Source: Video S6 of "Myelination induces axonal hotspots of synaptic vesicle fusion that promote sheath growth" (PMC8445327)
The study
The authors image synaptic vesicle fusion along single neurons in the spinal cord of living, paralysed zebrafish larvae (imaged at about 3-5 days post-fertilization) and ask how it relates to myelination of the axon.

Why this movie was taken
Rohon-Beard neurons are dorsal spinal cord neurons with a large soma and large longitudinal axons that stay essentially unmyelinated; they serve as a comparison with axons that become myelinated. One Rohon-Beard neuron expresses SypHy, synaptophysin fused to four pH-sensitive pHluorins facing the vesicle lumen: quenched inside acidic vesicles, fluorescent when a vesicle fuses with the membrane. SypHy on the cell surface gives a steady background that outlines the cell. Single panel of raw fluorescence, apparently in false colour (dark purple low, through orange, to white high). No separate myelin marker is described for this movie. Confocal (Airyscan) imaging; printed clock in min:sec, 00:00 to 12:25, about 1.8 s per frame judging from the clock and frame count. Scale bar 5 µm. An arrowhead is drawn in some frames; the caption does not explain it.

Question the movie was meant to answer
Does synaptic vesicle fusion occur along the axon of a Rohon-Beard neuron, and if so where and how often?

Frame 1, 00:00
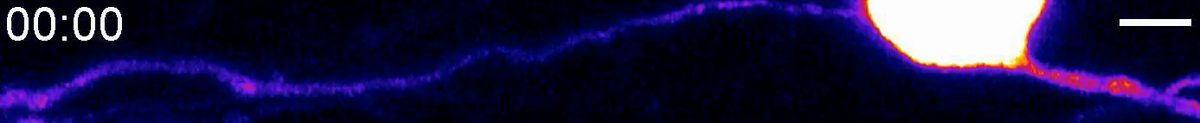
A Rohon-Beard cell is a mechanosensory neuron of the dorsal spinal cord. From its large soma it sends one central axon toward the head and one toward the tail, and in other work these axons excite spinal interneurons through glutamate release. Vesicles carrying SypHy stay dark while their proton pump keeps the lumen acidic. When one fuses, its lumen opens to neutral extracellular fluid and the pHluorins light up; the signal then fades as SypHy disperses in the membrane or is retrieved and re-acidified. The experiment asks whether such fusions occur along an axon that stays essentially unmyelinated, and at which sites.

At the start the neuron shows its resting pattern. The soma saturates, probably because much SypHy is on its surface and in newly made, near-neutral compartments such as the ER, so fusion could not be read there. One axon leaves as a thicker, brighter process with a swelling near the soma; the opposite one is thin and dim, with mild local enlargements that could be varicosities holding vesicles or simply more membrane. Beside one of these, a faint nub projects from the shaft, perhaps a short filopodium. A single frame cannot separate fusion from steady surface SypHy, so no site can yet be called active.

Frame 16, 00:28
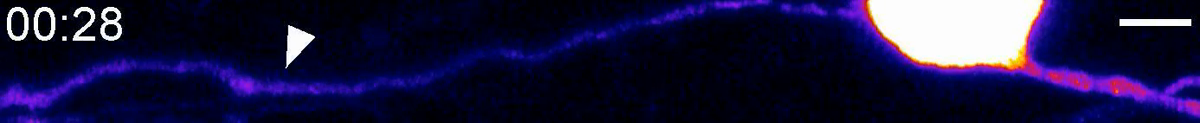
The axon stays essentially silent over these 28 seconds: no site brightens abruptly and then decays as a vesicle fusion would. The enlargements along the thin axon and the swelling near the soma keep nearly the same SypHy level, with only frame-to-frame flicker and perhaps slight dimming in the swelling, which bleaching could explain. Such steadiness fits standing surface SypHy, or simply more membrane there, better than recent exocytosis. It does not show that these sites lack vesicles, because acidic vesicles are invisible. Rohon-Beard cells fire mainly when the skin is touched, so low spontaneous release would be unsurprising in a paralysed larva.

The authors' arrowhead now points to the thin axon beside the enlargement with the nub. SypHy has not risen there, so the mark probably anticipates an event. The nub persists until about 00:22 and is fainter now, too small a change to call retraction.

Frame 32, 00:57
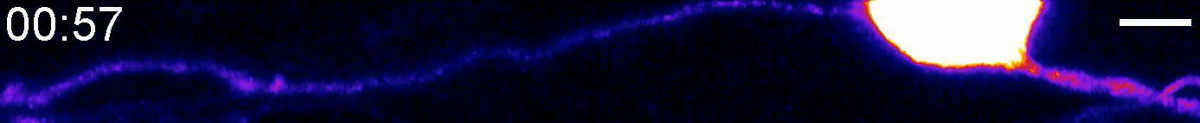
The Rohon-Beard axon now shows its first event that looks like vesicle fusion, on the thin axon about 2 µm soma-ward of the enlargement, at the site the arrowhead had anticipated. SypHy there is still at its resting level at 00:33, jumps within about two frames at 00:37 to 00:39, climbs again to a maximum near 00:52 and has only begun to fade at 00:57. The spot keeps its place along the axon to within a fraction of a micrometre, which argues against a passing carrier, while the neighbouring enlargement and the rest of the axon do not rise, which argues against a focus shift.

Vesicle lumens probably opened here and lost their acidity. Most of the rise is as abrupt as one fusion should be; the smaller second climb and the plateau suggest a further fusion, or SypHy held at the site before retrieval and re-acidification. The spot sits slightly to one side of the shaft, where a nub stood earlier, so a small protrusion could contribute. The enlargement itself stays silent, so greater width alone does not mark where release happens.

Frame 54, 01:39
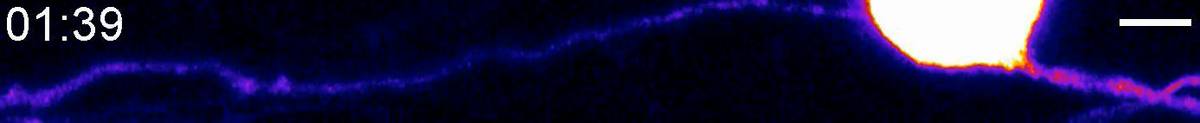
The axon fires no clear new fusion event in these 42 seconds, and the site beside the enlargement gives back most of its SypHy signal. The spot stays compact and in place until about 01:14, then drops to near its resting level between about 01:18 and 01:25. It therefore stayed above half of its peak for about 40 seconds, after which only a weak bump remains at 01:39.

In cultured neurons, single-vesicle retrieval ranges from under a second to more than 20 seconds, and about half of synaptophysin events show no retrieval within the recording [PMC5959719]. A fusion lasting about 40 seconds fits that slow class, with SypHy held near the site before it is retrieved and re-acidified. The remaining bump stands off the shaft, much like the nub there before the event, so it may be a short protrusion carrying surface SypHy rather than the tail of the fusion.

The rest of the axon only flickers, so detectable release remains sparse.

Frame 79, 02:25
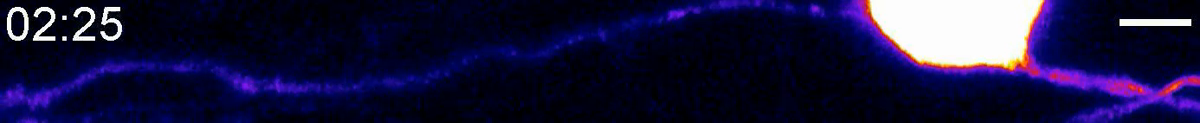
The active site on the Rohon-Beard axon changes little now, because most of its SypHy signal had already gone by about 01:25. What remains is a weak bump, off the shaft and as strong as the nub seen there at the start, which persists through 02:25. The main event, a rise over a few seconds and a return over about half a minute after the plateau, fits exocytosis followed by retrieval and re-acidification, while some SypHy may have diffused away. No signal visibly spreads along the shaft, but dilute surface SypHy would be hard to see.

The bump is better read as standing surface SypHy on a short protrusion, although slowly retrieved protein would look similar. The enlargement remains visible beside it, so focus loss or bleaching alone explains the event's fall poorly.

Near the far end of the soma's thicker process, a second labelled neurite that crosses it is brightening steadily along its length. A stretch that brightens together suggests that this neurite is coming into focus, so the tissue may be shifting slightly. Elsewhere the thin axon shows no second fusion site.

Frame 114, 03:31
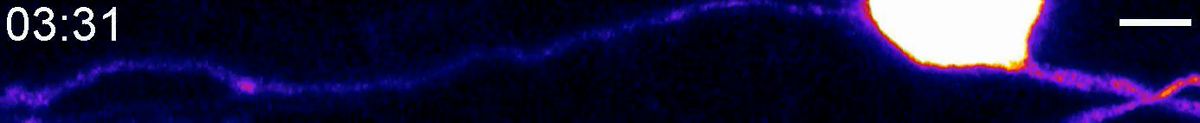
The Rohon-Beard axon gives a second, weaker candidate for vesicle fusion, this time inside the enlargement. SypHy there holds its level until about 03:26, then rises by roughly a fifth within two or three frames at about 03:29 and is still high and compact at 03:31. The rise stays centred within the enlargement, while the first site and the shaft on either side do not change, which argues against a focus shift. Such an abrupt local gain fits vesicles opening to neutral fluid, but membrane gathering in the varicosity could resemble it, and only a decay in place would strengthen the case.

At the first site, the weak off-shaft bump fades between about 02:48 and 03:15. It outlasted the compact spot by well over a minute, so a short protrusion that withdrew or left focus explains it better than a long tail of re-acidification.

The neurite crossing the soma's thicker process keeps brightening on both sides of the crossing, which still fits slow entry into focus better than release at one site.

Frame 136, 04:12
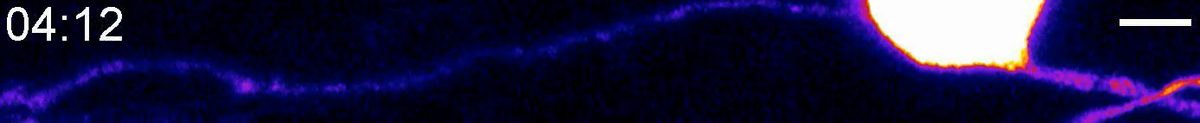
The enlargement completes what looks like a weak fusion event. Its SypHy, raised abruptly at 03:29, stays high for about 20 seconds, drops around 03:47 to 03:52, and by 04:12 is close to its earlier level. An abrupt rise, a hold and a decay in one place, with the neighbouring shaft steady, are what vesicle fusion followed by retrieval and re-acidification should give. The gain was only about a fifth of the enlargement's standing level, so I would count it as a weaker candidate; a local shift of membrane within the varicosity remains possible.

Faint SypHy puncta also seem to travel away from the soma along the thin axon between about 03:47 and 04:12, at roughly half a micrometre per second. A punctum that moves is more likely a transport carrier whose lumen is not fully acidic than a fusion site. A small stationary rise, about 7 µm soma-ward of the enlargement, begins near 04:03 and is too weak to assign.

The crossing neurite continues to brighten along its length. Over four minutes, roughly 60 µm of thin axon has given one clear and one weaker candidate, both in a stretch of about 2.5 µm.

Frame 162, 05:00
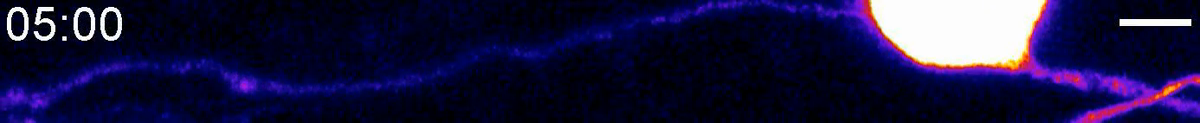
The Rohon-Beard axon shows no clear new fusion event in these 48 seconds. The small SypHy rise about 7 µm soma-ward of the enlargement holds until about 04:34 and is gone by 04:40. A faint punctum moving away from the soma passes this stretch between about 04:17 and 04:35, and from about 04:36 another faint signal moves from it toward the soma. Carriers pausing there therefore explain the rise at least as well as fusion, and I would not count it.

The first active site stays at the level it had before its event, a little above the neighbouring shaft. It does not release steadily; either its chance of fusion is low, or it needs a spike that the unstimulated cell has not fired. The enlargement keeps a standing SypHy level that wavers, without another step like the one at 03:29.

The crossing neurite is now the brightest process beyond the soma and stops gaining on its outer arm, so its slow entry into focus is probably nearly complete.

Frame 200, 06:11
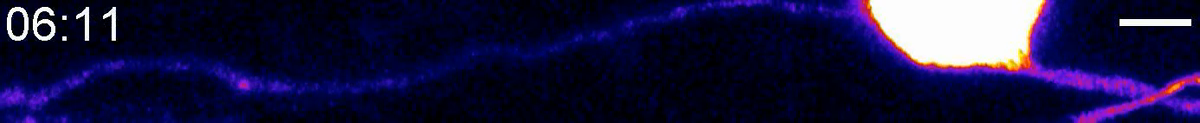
The Rohon-Beard axon goes another 71 seconds without a clear fusion event, but it appears to carry SypHy cargo toward the soma. A faint punctum moves soma-ward through the middle of the thin axon and reaches the stretch nearer the soma by about 05:37, at roughly 0.2 to 0.4 µm per second. Movement over this distance marks a transport carrier rather than fusion at a fixed site; its SypHy is visible, so its lumen is probably not fully acidic. It could be an endosome returning used membrane proteins, although the movie does not identify it.

The first active site stays at its resting level. An event like its first, lasting about 40 seconds, would have been seen, though a fusion quenched within a few seconds is harder to exclude. The enlargement alternates between diffuse (05:12, 05:47) and compact (05:25, 05:36, 06:11) without an abrupt lasting step. The candidates remain one clear and one weaker in just over six minutes, consistent with low spontaneous release in an untouched sensory neuron.

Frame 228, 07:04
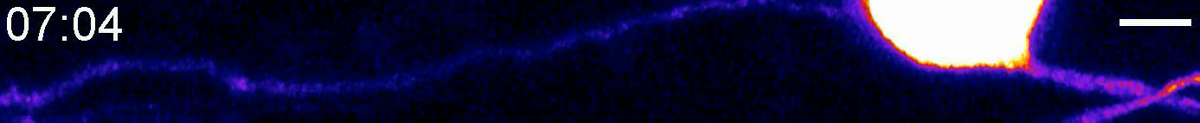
The Rohon-Beard axon transports SypHy-bearing cargo outward during these 53 seconds. From about 06:23 to the end of the interval, a faint punctum travels some 10 µm away from the soma along the thin axon, at about 0.2 µm per second. The speck at 06:28 lies on this path, so what looks like flicker in one frame is at least partly a moving carrier. A visible lumen suggests that the cargo is not strongly acidic, as in a precursor vesicle carrying newly made SypHy, but that identity is a guess.

No site shows a convincing fusion. The enlargement's concentrated SypHy spot from 06:11 is already weaker and more diffuse by 06:21, and by 07:04 is soft and only somewhat above the shaft. A small, quickly quenched fusion could produce so short a peak, but it lies within the varicosity's usual wavering.

The first active site stays at rest. Dark acidic vesicles may still be present, so this quiet speaks to rare spontaneous release rather than to an absence of vesicles.

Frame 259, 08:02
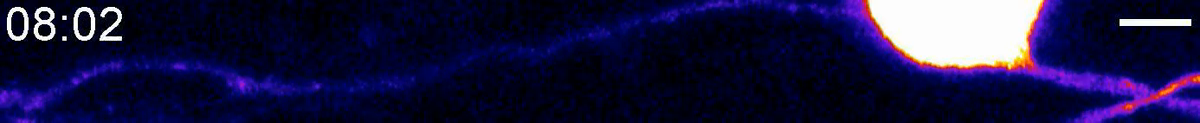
The enlargement on the thin Rohon-Beard axon brightens slightly but probably does not give a countable fusion. Its SypHy rises by about a tenth near 07:13, stays up for half a minute and falls back near 07:43. The rise and decay in place could report a small fusion, but the change is scarcely larger than the varicosity's usual wavering, so surface protein shifting on a wider stretch of membrane explains it as well.

A small speck partway toward the soma at 07:52 does not stand out from the noise and does not move along a path, so it adds nothing. The first active site stays at rest, nearly seven minutes after its compact spot faded.

One clear and one weaker candidate in eight minutes over roughly 60 µm is about 0.1 to 0.25 per minute. So few events give only a rough rate, and brief fusions may be missed.

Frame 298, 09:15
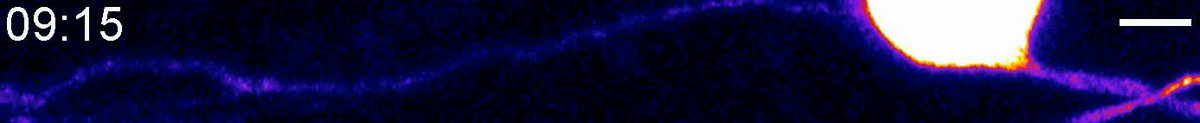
The thin Rohon-Beard axon gives another weaker fusion candidate, between the enlargement and the first active site. SypHy there jumps within two frames at about 08:41, relaxes to an intermediate level and peaks again near 09:15. The abrupt onset fits vesicles opening to neutral fluid, and the second peak a further fusion, though the signal is dim and could include membrane shifting from the enlargement. All three candidates now lie within about 2.5 µm, so this stretch may be a preferred release site.

From about 08:14 a bright SypHy punctum leaves the soma and travels some 8 µm outward along the axon by 08:50, at about 0.2 µm per second, then pauses. It is probably a carrier moving anterogradely with a lumen that is not fully acidic.

On the bright neurite that crosses the soma's thicker process just beyond its swelling, a compact SypHy spot appears near 08:58 and by 09:15 lies about half a micrometre farther out. Its sudden appearance fits fusion, but the shift fits a moving carrier better. This neurite could be a branch or belong to another labelled cell, so the spot cannot be assigned to this axon.

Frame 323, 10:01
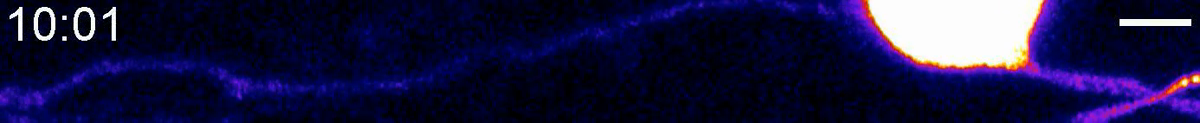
The candidate between the enlargement and the first active site decays in place. Its SypHy passes a second peak at about 09:15 and returns to shaft level by about 09:43, a minute after the abrupt onset at 08:41. Rise and decay at one place fit one or two small fusions followed by retrieval and re-acidification. The first active site stays at rest. At the bend beyond the enlargement a SypHy speck wavers in place, peaking modestly at 09:46, without an abrupt rise.

The carrier that had paused on the axon nearer the soma moves on from about 09:24 and advances about 5 µm by 09:44. This stop-and-go movement is typical of cargo on microtubules.

On the bright crossing neurite, SypHy peaks nearer the crossing at 09:22, then mainly farther out at 09:39 and 09:46, and at two neighbouring places by 10:01. Near-neutral carriers shuttling along the neurite explain this better than one fusion, although repeated fusions at adjacent sites remain possible. With its owner unknown, the thin axon's tally is one clear and two weaker candidates in ten minutes.

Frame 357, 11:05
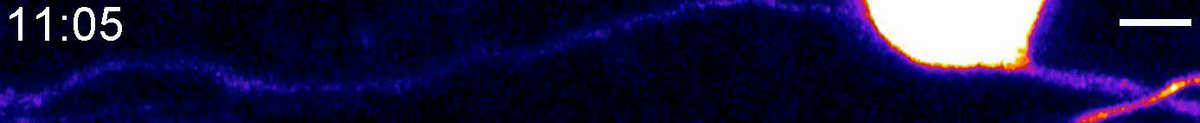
A bright SypHy punctum leaves the soma along the thin Rohon-Beard axon at about 10:40 and has travelled 5 to 6 µm by 11:05, near 0.2 µm per second. It stays compact and moves steadily, so it is a transport carrier going outward rather than a fusion site. SypHy is visible inside it, which suggests a lumen that is not strongly acidic, perhaps a precursor vesicle carrying newly made protein.

No fusion is convincing. A faint SypHy-bearing nub stands off the shaft beside the enlargement from 10:01, strengthens slowly to about 10:35 and is gone by 10:54. With no abrupt rise, a short filopodium carrying surface SypHy that withdrew or left focus fits better than exocytosis. It also shows that protrusion-like signals can come and go around this enlargement.

On the crossing neurite, the outer SypHy spots persist to about 10:22 and weaken by 10:44; a new concentration then forms nearer the crossing and is compact by 11:05. Shifting near-neutral carriers still explain this best. The neurite also brightens on both sides of the crossing, while the soma's dimmer process does not, so a focus change probably contributes.

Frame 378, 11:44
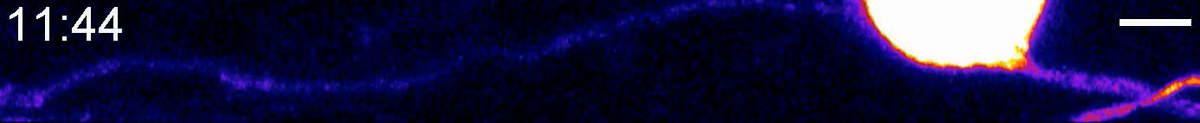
The carrier on the thin Rohon-Beard axon keeps moving outward, covering about 14 µm in these 39 seconds at roughly 0.35 µm per second. The SypHy speck partway toward the soma at 11:38 is this same punctum in passing, about two thirds of the way from the first active site to the soma; by 11:44 it is farther along. Its compact shape and steady progress fit cargo pulled along microtubules by a kinesin, somewhat below the 0.5 µm per second and more usual for fast transport [PMC10527734]. A dimmer signal may also move outward nearer the enlargement, but it is close to the noise.

No site brightens in place like a fusion. The enlargement keeps its modest SypHy level, the nub that left by 10:54 does not clearly return, and the first active site stays at rest.

On the crossing neurite, the SypHy concentration that was compact at 11:05 splits into two neighbouring peaks, weakens by about 11:20, and leaves a broader signal by 11:44, while a faint enhancement shifts through the crossing. Carriers moving in both directions fit this, though fusion followed by spread, and focus drift, could contribute.

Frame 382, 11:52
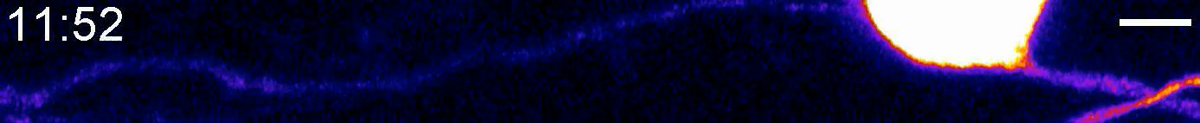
The outward-moving carrier on the thin Rohon-Beard axon slows as it reaches a point a little more than halfway from the soma to the enlargement, and it is nearly stationary by 11:52. Pausing is common for axonal cargo, so a SypHy spot that now holds its place here should not be taken for fusion. No other site shows an abrupt rise: SypHy at the enlargement and at the bend beyond it only flickers, and the first active site stays at rest.

On the crossing neurite, SypHy becomes more continuous through the crossing by 11:46, and the enhancement advances toward the outer arm by 11:52. A carrier passing through the crossing could do this, and so could the neurite moving slightly back into focus; eight seconds are too few to decide. The soma's own process holds its standing level.

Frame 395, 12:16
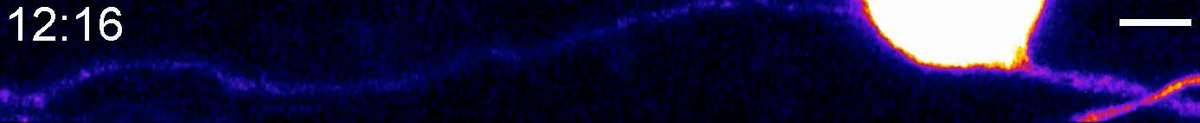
The SypHy carrier pauses on the thin Rohon-Beard axon, then moves on. From 11:52 to about 12:08 it holds its place about halfway between the enlargement and the soma, and by 12:16 it is some 2 µm farther out. A single frame would show a stationary spot like a fusion, but this punctum arrived from the soma side and leaves in the same direction. It stays compact without spreading along the shaft, so its SypHy was probably never delivered to the surface there.

No site shows a convincing fusion. The enlargement again alternates between compact and spread, and the first active site stays at rest. The crossing neurite keeps a high SypHy level on both sides of the crossing, with only small shifts in its peaks.

One clear candidate in just over twelve minutes puts detectable spontaneous release at roughly 0.08 per minute, or about 0.25 if the two weaker ones are included. That shows this unmyelinated axon is probably capable of fusion but rarely does so without touch.

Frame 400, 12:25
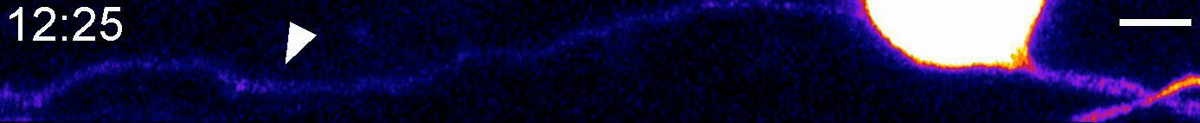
The thin Rohon-Beard axon ends the recording without a fusion: no site shows an abrupt SypHy rise over these nine seconds, while the carrier that left the soma at about 10:40 creeps another micrometre outward. The arrowhead returns in the last frame, just beside the first active site, where SypHy is at its resting level. In another recording of this study the final image labels such arrowheads as positions of annotated events, so the authors probably counted one event here. The crossing neurite holds its level.

Over 12 minutes, this axon gave one clear candidate, a rise over a few seconds that stayed above half its peak for about 40 seconds, and two weaker ones at 03:29 and 08:41. All lie within about 2.5 µm beside or in one enlargement. That supports fusion along an essentially unmyelinated axon, but rarely and at one place, with small protrusions still a possible alternative. Low spontaneous firing without touch, few release-ready vesicles, or a low chance of fusion could each explain the quiet. This movie cannot separate them, or show that lack of myelination is the cause.

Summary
Rohon-Beard neurons are touch-sensing cells whose central axons excite spinal interneurons by releasing glutamate. SypHy stays dark in acidic vesicles, brightens when fusion opens the lumen to neutral fluid, and fades as the protein disperses or is retrieved and re-acidified. Here the soma is saturated throughout, so fusion cannot be read there. The thin axon carries a low standing SypHy level, probably on its surface, and dims by about 40% by 12:25. An axon in another recording of the study dims by a similar fraction, so bleaching probably explains much of this.

The axon produced one clear candidate event: about 2 µm from an enlargement, a SypHy spot appeared abruptly at 00:37, peaked near 00:52 and fell to near rest by 01:25, leaving a weak off-shaft bump until about 03:10. Two weaker candidates followed nearby, inside the enlargement at 03:29 (about 20 seconds) and just beside it at 08:41 (about a minute). The axon also carried moving SypHy puncta, most clearly one that left the soma at about 10:40 and travelled about 26 µm outward. A neurite crossing the soma's other process brightened over the first four minutes, probably as it came into focus, and showed shifting SypHy peaks from 08:58; its owner is unknown.

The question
The movie answers partly. Fusion probably can occur along this Rohon-Beard axon: SypHy rose within a few seconds at 00:37, held its place and decayed, while the neighbouring enlargement did not brighten. A transient protrusion remains possible. The arrowhead marks this site before the event and again at 12:25, and the authors probably annotated this one event. One event in 12.4 minutes over roughly 60 µm is about 0.08 per minute, or about 0.25 with the two weaker candidates, a very rough estimate because quick, small fusions could be missed. All three lie within about 2.5 µm, so release is sparse and local. The moving puncta and the crossing neurite should not be counted. One untouched cell, with no myelinated axon beside it, cannot show whether missing myelin explains the rarity.

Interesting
1. Three candidate events fall in one stretch of about 2.5 µm beside and in an enlargement. This may be a preferred release site, perhaps a nascent synaptic contact. Confidence is good for the first event and moderate for the other two. Repeated imaging with touch or evoked spikes, tetanus toxin expression to block fusion, and a label for partner neurons would test it.

2. SypHy puncta travelled along the axon, clearly outward at 08:14, 10:40 and less brightly at 06:23, at about 0.2 to 0.4 µm per second with pauses; a fainter one moved toward the soma near 05:00 to 05:37. They may be precursor vesicles or endosomes whose lumens are not fully acidic. Confidence is high for the 10:40 carrier's movement, lower for its identity. A pausing carrier can mimic fusion. A pH-insensitive vesicle tag and a kinesin mutant would distinguish them.

3. Small protrusion-like nubs came and went around the enlargement (00:00 to 00:22, about 01:25 to 03:10, 10:01 to 10:50). Release and membrane remodelling may share a location. My confidence is low, as the nubs are near the detection limit. Membrane and actin markers would test it.

